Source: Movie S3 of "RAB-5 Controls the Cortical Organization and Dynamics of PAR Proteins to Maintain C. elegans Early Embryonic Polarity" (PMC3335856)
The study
The authors deplete endocytic regulators, mainly the small GTPase RAB-5, by RNAi in early C. elegans embryos. They test what this does to polarity, including the behaviour of the polarity protein PAR-6 at the cell cortex.

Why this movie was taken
It illustrates the automated detection and tracking method used to measure PAR-6 at the cortex. It shows a wild-type embryo expressing PAR-6::GFP (grey), filmed by TIRF microscopy, which detects fluorophores within about 200 nm of the coverslip. Red spots are fluorescence events recognised by the tracking software. Yellow lines also appear; the caption does not explain them, but they are probably the tracked paths. Single panel; 50 frames, taken 1 s apart and played at 10 images per second; no clock is printed. Scale bar (white) 5 µm. The caption does not give the polarity phase or the embryo's orientation; in the paper's figures anterior is to the left.

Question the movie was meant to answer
Can individual PAR-6::GFP structures at the cortex be detected and followed over time, and how long does each one stay visible?

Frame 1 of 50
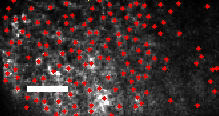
The cortex of this one-cell-stage or early embryo, a thin actomyosin layer under the plasma membrane, carries PAR-6 unevenly: PAR-6::GFP is dense over about two-thirds of the visible surface and sparse over the rest. PAR-6 works with PAR-3 and the kinase PKC-3, bound to CDC-42 at the membrane. In other work, cortical flow carries this complex anteriorly, and mutual exclusion with posterior PAR-1 and PAR-2 then maintains the boundary. The enriched side is therefore probably anterior, and polarity already established or well under way, although looser contact with the coverslip could also dim the other end.

Within the rich domain, PAR-6 is not a smooth sheet. It forms a few bright clusters, some a micrometre or more across, among many faint puncta on a diffuse background. The clusters may be oligomeric PAR assemblies, with the fainter pool closer to freely exchanging molecules; one frame cannot tell. Software detections crowd this domain and thin out beyond it, where the few isolated ones may be sparse PAR-6 or noise.

The experiment asks how long each structure persists at the cortex. A spot can vanish by detaching, dispersing, moving inward or bleaching, so visible duration is not simply binding time. This wild-type behaviour is the reference for RAB-5 depletion.

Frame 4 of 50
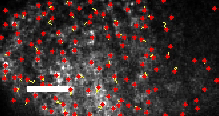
PAR-6 keeps its domain over these three seconds, while the structures inside it change from one second to the next. The rich and sparse regions hold their places, but most faint puncta cannot be matched between frames, and the tracks that do form are short, mostly under a micrometre. Detachment alone is an unlikely cause: in other work, PAR-6 stays on the membrane for more than 100 s on average and diffuses at about 0.1 µm²/s, roughly 0.6 µm in a second (PMC10238861). Faint spots are therefore probably mobile molecules meeting and parting, plus camera noise, and some tracks may join different molecules.

The large cluster near the lower edge of the rich domain stays put but changes outline each second and is more diffuse now, as a loose assembly might be, although focus or TIRF depth could also alter it. The tracks share no direction, but slow cortical flow would shift PAR-6 too little in three seconds to show.

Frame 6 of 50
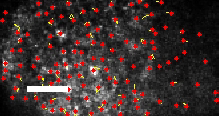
Bright PAR-6 assemblies form and disappear on this cortex within a second or two, while the domain they occupy stays put. Two compact clusters emerge from dimmer signal at the next time point and are still bright one second later, one in the upper part of the rich domain and one near its centre. The central one shifts by less than half a micrometre and is tracked. Over the same second, a bright patch between them, higher in the domain, is lost, while a cluster at the far edge of the rich side persists almost in place.

Because some clusters brighten as others fade, a shift in focus or bleaching across the whole field is unlikely. Local gathering and dispersal of PAR-6 at the membrane could explain this, as could vesicles or folds carrying PAR-6 into and out of the thin TIRF layer; PAR-6::GFP alone cannot separate these. Tracks on the sparse side remain brief, and the domain edge shows no clear advance.

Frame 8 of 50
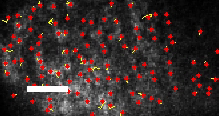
The bright central PAR-6 cluster lasts only a second or two: it is prominent at the start of this interval and gone one second later. The cluster above it behaves differently. It stays in place and, though it looks softer in the last frame, is still about twice as bright as its surroundings, so PAR-6 has not left that site. A compact cluster brightens near the lower edge of the rich domain as the central one disappears, then dims in turn. Losses and gains this local argue against bleaching. The central PAR-6 may have dispersed along the membrane, since diffusion known from other work would carry molecules about 0.6 µm in a second (PMC10238861), or left the TIRF layer; no departing vesicle is visible.

The central track continues through dim signal for two more seconds, drifting less than a micrometre, so its duration outlasts the bright assembly. It may follow a remnant or link to neighbouring PAR-6.

In the last frame the whole domain loses contrast by about a tenth, so a slight focus change probably accounts for much of the upper cluster's softening. The rich and sparse regions otherwise persist, suggesting that domain stability does not depend on individual clusters.

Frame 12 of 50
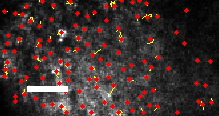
PAR-6 holds its bright assembly at the upper site and packs it more tightly. The cluster did not leave: it stays at least twice as bright as its surroundings throughout, regains its contrast within a second as the whole domain becomes grainier again, and then condenses into a compact structure about a micrometre across. At the end it is tracked almost in place, with a small satellite just below it. This assembly has now lasted at least seven seconds. Such stability would suit a scaffold that holds PAR-6, perhaps PAR-3 oligomers, which are stably bound and slow-moving in other work (PMC11383301). A membrane fold resting against the coverslip would look similar.

Other assemblies turn over faster. Lower in the domain, one tracked cluster is bright for about two seconds and then dims, while its neighbour, just over a micrometre away, stays dim for most of the interval and brightens in the last second. Two compact clusters near the far edge of the rich side appear together; one is lost within a second and the other fades over about three. The domain boundary shows no clear shift.

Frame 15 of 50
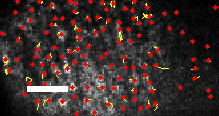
PAR-6 at the upper site is now dispersing or leaving the TIRF layer, about ten seconds after the assembly first appeared. It is still bright one second on, then dims over the next two into a more diffuse patch, tracked almost in place. The cluster has therefore lasted far longer than the second or two seen at the central site, so PAR-6 assemblies on one cortex differ widely in lifetime. Slow dissolution of a scaffold could end it, but a membrane fold moving off the coverslip would look the same.

Other sites follow their own timing. Beside the lower tracked cluster, just over a micrometre away, PAR-6 returns within a second to a site that was bright a few seconds earlier, condenses into a compact, tracked structure, and then begins to dim. Its neighbour weakens as it appears, so PAR-6 may have moved between them, though independent assembly is equally possible. At the far edge of the rich side, a diffuse patch brightens, becomes more compact and partly fades.

The domain boundary still shows no clear shift, so this local turnover is not yet accompanied by any visible change in polarity.

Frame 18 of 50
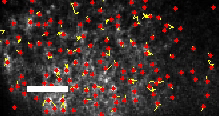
PAR-6 keeps redistributing within its domain, and its sites differ in how long they last. In the upper part, toward the far edge of the rich side, a diffuse patch gathers within a second and stays, tracked almost in place, for the remaining two. The upper site described earlier remains dim, yet its track continues, so the track again outlasts the bright assembly. The paired sites lower in the domain flicker but keep their positions, as anchored assemblies might.

Nearer the domain boundary, PAR-6 forms a narrow streak, up to about 2 µm long, that persists for two seconds and then dims. Its shape could reflect a membrane fold or PAR-6 aligned along the cortex, perhaps with actomyosin; without a membrane or actin marker this is a guess.

Elsewhere, compact puncta appear for only about a second. A bright central patch in the last frame carries no detection, so the software misses some PAR-6 structures as well as following dim signal. The domain boundary shows no clear shift.

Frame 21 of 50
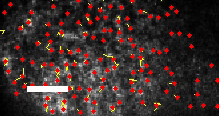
PAR-6 briefly lines up into linear structures as well as gathering into clusters. On the boundary side of the rich domain, where the earlier streak had dimmed, a bright spot reappears within a second at the head of faint strands running several micrometres toward the sparse region. One second later the spot is gone and the strands have broken into dim, patchy signal. A shorter streak, just under 2 µm, appears in the upper part of the domain in the last frame. Cortical flow known from other embryos is far too slow to assemble such lines in a second. A membrane fold, ruffle or filopodium entering the TIRF layer is more plausible: in other work, folds and filopodia concentrate in the anterior and make membrane proteins look locally enriched (PMC6679585). PAR-6 briefly aligning along cortical actomyosin remains possible.

Compact sites behave differently. At the far edge of the rich side, PAR-6 dims and then condenses again almost in place. Near the lower edge, a tracked cluster brightens and stays bright, while the undetected central patch broadens and disperses within two seconds. The domain boundary shows no clear shift.

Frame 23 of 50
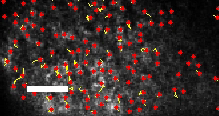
PAR-6 assemblies toward the far edge of the rich domain loosen while new patches gather nearer its lower centre. The upper far-edge cluster spreads into a diffuse patch within a second and is barely distinct after two. The tracked site at the edge itself stays bright for one second before dimming. The cluster near the lower edge keeps its brightness for the first second, then weakens, while PAR-6 brightens in a patch just under 2 µm beside it, so even a persistent site can lose its compact form within a second.

Over the same two seconds, PAR-6 brightens in the lower centre, first as an elongated patch and then as several separate ones. PAR-6 may be leaving some scaffolds and collecting on others, but a small change in how the cortex meets the coverslip could also shift signal across several sites. Nothing is seen moving between them.

The upper streak fades within a second but partly returns at the same place in the next, now as a short, patchy, detected band. Its site therefore outlasts one bright appearance, as a fold rocking against the coverslip or a local scaffold might. The domain boundary remains in place.

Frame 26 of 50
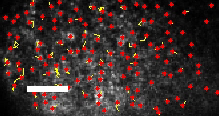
PAR-6 in the lower centre of the rich domain spreads and then gathers again. Its separate patches merge within a second into an elongated bright band several micrometres long, which breaks up into diffuse signal a second later. By the end, a compact, detected structure has condensed near the lower part of that band. Repeated gathering here would fit a cortical region that favours PAR-6 clustering, though a patch of cortex shifting within the TIRF layer remains possible. Near the lower edge, PAR-6 is brighter in two areas just under 2 µm apart before going diffuse.

Higher up, a compact cluster appears for one second and is lost, while another less than 2 µm away brightens a little. The second lies where the short streak had been and had already held signal for some seconds. Diffusion measured elsewhere would carry PAR-6 only about 0.6 µm in a second (PMC10238861), so the two are probably independent assemblies.

Toward the boundary, one patch carrying a single detection carries two a second later, so detections do not count assemblies one for one. The domain boundary shows no clear shift.

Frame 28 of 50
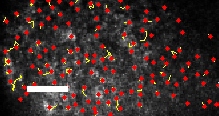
PAR-6 completes a cycle of gathering and loosening at one site within two seconds. Toward the domain boundary, a dim patch carrying two detections condenses within a second into a bright, compact cluster with one, then loosens into a diffuse patch about as wide as before. The signal spreads around the site rather than simply vanishing, which fits PAR-6 dispersing along the membrane, though a fold dipping in and out of the TIRF layer could look similar.

Other sites keep their own timing. The upper cluster holds its place for all three time points, softening and then brightening over a broader area. The lower-centre assembly breaks up and partly re-forms almost in place, a return that supports a lasting site with fluctuating PAR-6 content. Near the lower edge, by contrast, the new compact cluster lies about 1.5 µm from the one that was brightest there a few seconds earlier, so this is a different focus within a broad, lastingly enriched patch.

Two central puncta visible for only a second carry no detection, so brief assemblies can be missed. The domain boundary shows no clear shift.

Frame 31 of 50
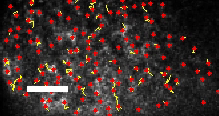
PAR-6 at the lower edge of the rich domain now goes from one bright focus to two, at much the same spacing as a few seconds earlier. Its compact cluster spreads into a broad patch within a second and condenses again a second later. By the last time point, PAR-6 is concentrated in two bright areas just under 2 µm apart. Dim signal already lay at the second position, and diffusion measured elsewhere is too slow to carry much PAR-6 that far in a second (PMC10238861), so separate gathering at two neighbouring sites is likelier than one assembly dividing.

Toward the boundary, the diffuse patch left by the last cycle narrows into a streak about 2 µm long, which persists for another second before its upper end becomes brightest. A membrane fold changing its contact with the coverslip would explain this reshaping, so simple dispersal along the membrane is less secure here than I suggested.

The upper cluster is detected almost in place throughout, broadening at the end, whereas a compact punctum toward the far edge is visible for only one second. The domain boundary shows no clear shift.

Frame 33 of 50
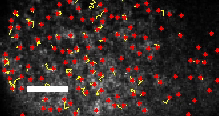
PAR-6 loses two prominent structures and gathers at another, again without moving its domain. The pair of bright areas near the lower edge loosens within a second and is diffuse after two. Meanwhile PAR-6 brightens about 4 µm away, in the lower centre, into a cluster that is undetected at first but detected a second later. That distance is too great for diffusion at the rate measured elsewhere (PMC10238861) to cross in two seconds, and nothing is seen crossing, so local gathering is likelier than exchange between the sites.

Toward the boundary, the streak bends into a looser arc for one second and then almost disappears. This change of shape before loss fits a membrane fold leaving the TIRF layer, though PAR-6 dispersing along the membrane is not excluded. The upper cluster remains detected almost in place but is dimmer.

Near the far edge, a compact punctum visible for one second goes undetected, while detections continue on the sparse side with little visible PAR-6 beneath them, so noise probably contributes many short-lived events there.

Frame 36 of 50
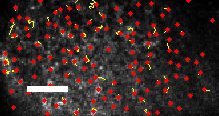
PAR-6 gathers again in two areas near the lower edge of the rich domain, about 2 µm apart, after two seconds of mostly diffuse signal there. The pair is therefore recurrent. Its return at similar spacing supports neighbouring lasting sites, perhaps PAR-3-containing scaffolds that repeatedly trap PAR-6, although the same patch of cortex re-entering the TIRF layer would look alike.

The lower-centre cluster softens within a second, and PAR-6 there forms a broad haze. By the last time point the haze has thinned, and a compact, detected cluster stands out about 2–3 µm higher. The upper cluster fades into its surroundings after about ten seconds in one place, so it too was a long-lived assembly. PAR-6 meanwhile brightens at the far edge and collects near the domain boundary at a site detected almost in place. These opposite changes argue against bleaching alone.

Two compact central puncta carry no detection, so brief assemblies are still missed. The domain boundary shows no clear shift.

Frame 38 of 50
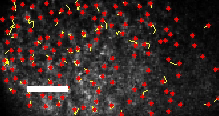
PAR-6 loosens from compact clusters into a broader haze through the centre and lower part of the rich domain. The paired assemblies near the lower edge weaken within a second, leaving a diffuse patch at one site, so their latest recurrence was brief. The lower-centre cluster fades too, as a brighter, undetected one gathers about 1.5 µm away. That one largely disperses a second later, when broader patches appear on either side, 2–4 µm away. Diffusion at the rate measured elsewhere could not carry PAR-6 that far in a second (PMC10238861), so separate gathering or altered contact with the coverslip is likelier than spread from the lost cluster.

Near the domain boundary, the clustered PAR-6 dims over two seconds into haze while its track continues and bends by about a micrometre. This site therefore seems less fixed than it first appeared, and the path may link different faint PAR-6 signals. The far edge also dims, yet the domain boundary shows no clear shift.

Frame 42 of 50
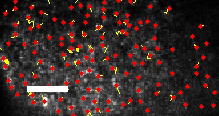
PAR-6 gathers strongly again near the lower edge of the rich domain, apparently where the paired assemblies had left a diffuse patch. The patch stays broad for a second, narrows into a bright streak, then condenses over two more seconds into a compact structure about 1 µm long, now the brightest in view. Its track moves less than half a micrometre, and most of the domain does not brighten with it. This supports a lasting site, perhaps a PAR-3-containing scaffold that concentrates PAR-6 over seconds, though a membrane fold or vesicle moving deeper into the TIRF layer would also brighten this way.

Near the domain boundary, by contrast, a very bright punctum is visible for one second only, undetected and with no precursor or remnant. A vesicle briefly touching the TIRF layer could do this, but so could a camera artefact.

In the lower centre, PAR-6 breaks from a hazy band into smaller puncta. The domain boundary shows no clear shift.

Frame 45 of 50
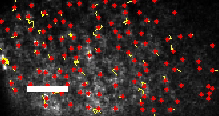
PAR-6 again loosens at the lower-edge site, losing within three seconds the compact form it took about as long to build. The assembly stays bright for one second, spreads and weakens in the next, and ends as dim signal with two detections beside a diffuse patch about 1.5 µm away. PAR-6 may have spread along the membrane into that patch, possibly the second of the recurrent pair, but separate gathering or a change in TIRF contact remains possible.

Elsewhere PAR-6 accumulates. In the centre of the rich domain, scattered puncta give way to a bright patch, which is narrower and still detected in place a second later. At the far edge, PAR-6 stays bright around a dense, nearly stationary track and ends as two adjoining bright areas, as a long-lived site with fluctuating content might. Opposite changes at separate sites argue against bleaching or a uniform focus shift.

A short, bright streak in the lower centre lasts one second and goes undetected. The domain boundary shows no clear shift.

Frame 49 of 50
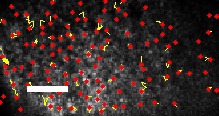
PAR-6 loses its compact form at the far edge of the rich domain while collecting again near the lower edge. The far-edge assembly dims within a second and is only faint haze by the end. Its dense path remains drawn, but the nearest detections now lie about half a micrometre from it, so the path alone does not show that one structure is still there; the software may be linking neighbouring weak signals.

The central cluster disperses within a second, partly recovers in the next, and ends as a small detected structure almost in place. This resembles the fluctuating content of other recurrent sites, although movement of the membrane within the TIRF layer remains possible. Near the lower edge, the diffuse patch strengthens over three seconds and stays broad, without regaining its earlier compact form. The whole lower part of the domain also brightens by about 5% midway, while the sparse side does not, so PAR-6 is accumulating there or that cortex is settling closer to the coverslip.

A short, bright streak in the lower centre is visible for one second and undetected. The domain boundary shows no clear shift, so PAR-6 asymmetry again outlasts its individual clusters.

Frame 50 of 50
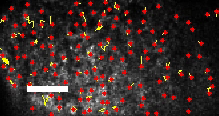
PAR-6 gathers again at two recurrent sites in the final second. The small central structure brightens into an irregular detected patch a little over a micrometre long, and part of the broad signal near the lower edge condenses into a compact cluster, also detected. Retained scaffolds collecting mobile PAR-6 could explain both, though membrane moving within the TIRF layer remains possible. A new compact punctum, about 2 µm from the central patch toward the far edge, goes undetected.

Over 50 seconds, most PAR-6 clusters have come and gone within a few seconds, but a few stayed bright in one place for about eight to ten, and the domain itself stayed put. The pattern has not drifted in any steady direction, so this turnover owes more to local gathering and loss than to transport by cortical flow. Some clusters can be followed, but missed clusters, detections on faint signal and uncertain links mean that track durations need controls before being read as PAR-6 residence times.

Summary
PAR-6 keeps a stable cortical domain while the structures within it change over seconds. From 0 to 49 s, PAR-6::GFP stays dense on one side, probably anterior, and sparse on the other; the edge stays within about 0.4 µm of one place. The pattern drifts less than 0.1 µm in 10 s, whereas the same measure detects drift in the paper's establishment-phase movie. Weak flow and clusters set in a strong diffuse background suggest maintenance phase, when diffuse PAR-6 dominates in other work (PMC5563072), but this movie does not prove the phase.

Lifetimes differ. A central cluster lasts a second or two (5–7 s). One upper assembly stays bright for about 10 s (4–14 s), a second, 1 µm away, for about 10 s (24–33 s), and one near the boundary for about 8 s (24–31 s). At the lower edge, PAR-6 brightens in two areas just under 2 µm apart near 30 s and again by 35 s; one then condenses at 41 s and loosens by 44 s. Scaffolds holding mobile PAR-6 could explain this, but so could membrane moving through the TIRF layer.

Average signal in the domain falls by about a quarter by 38 s, then recovers by about a tenth by 46 s, mainly in its lower part. Bleaching may contribute to the fall but cannot explain the recovery.

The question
The movie answers partly. Individual PAR-6 clusters can be detected and followed: the upper cluster is marked almost in place around frames 9–15, and the lower-edge cluster around frames 40–44. Most bright structures last from one to a few seconds; a few last 8–10 s, longer than chance alignment of brief flickers would give.

Lifetimes of single structures are less secure. About seven in ten of the brightest structures in each frame carry a detection, against about three in ten for random positions, so some are missed (frames 18, 36 and 42). One patch carries two detections (frame 26), and paths outlast bright signal (frames 8 and 18); a far-edge path stays drawn for about 35 s although the signal there comes and goes. Detections are about half as dense on the sparse side as in the rich domain, despite far less PAR-6, so noise probably contributes. One-second sampling cannot resolve shorter events, and disappearance may mean dispersal, departure from TIRF, bleaching or noise. No duration distribution is shown.

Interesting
1. *Some PAR-6 sites persist or recur* (upper assemblies, frames 5–15 and 25–34; lower-edge pair, frames 31–36). Lasting scaffolds, perhaps PAR-3 oligomers, may hold PAR-6 while most clusters turn over faster. The persistence is clear, the cause uncertain. Two-colour TIRF of PAR-6 with PAR-3 and a membrane marker, then with oligomerisation-defective PAR-3, would test this.

2. *PAR-6 briefly forms streaks* about 2 µm or longer (frames 17, 19, 21 and 30). Membrane folds or filopodia seem likelier than PAR-6 aligned on actomyosin, with low to moderate confidence; in other work such structures make membrane proteins look locally enriched (PMC6679585). Membrane and actin markers, with mild actin disruption, could separate these.

3. *A very bright punctum appears for a single second* (frame 40, without precursor or remnant). It could be a vesicle touching the cortex: in other work, PAR-6 puncta near the anterior membrane sometimes carry endocytic markers (PMC3785961). It covers only a pixel or two, so a camera artefact is equally possible and confidence is low. Faster imaging with a RAB-5 or membrane marker, plus GFP-free embryos as a noise control, would test this.

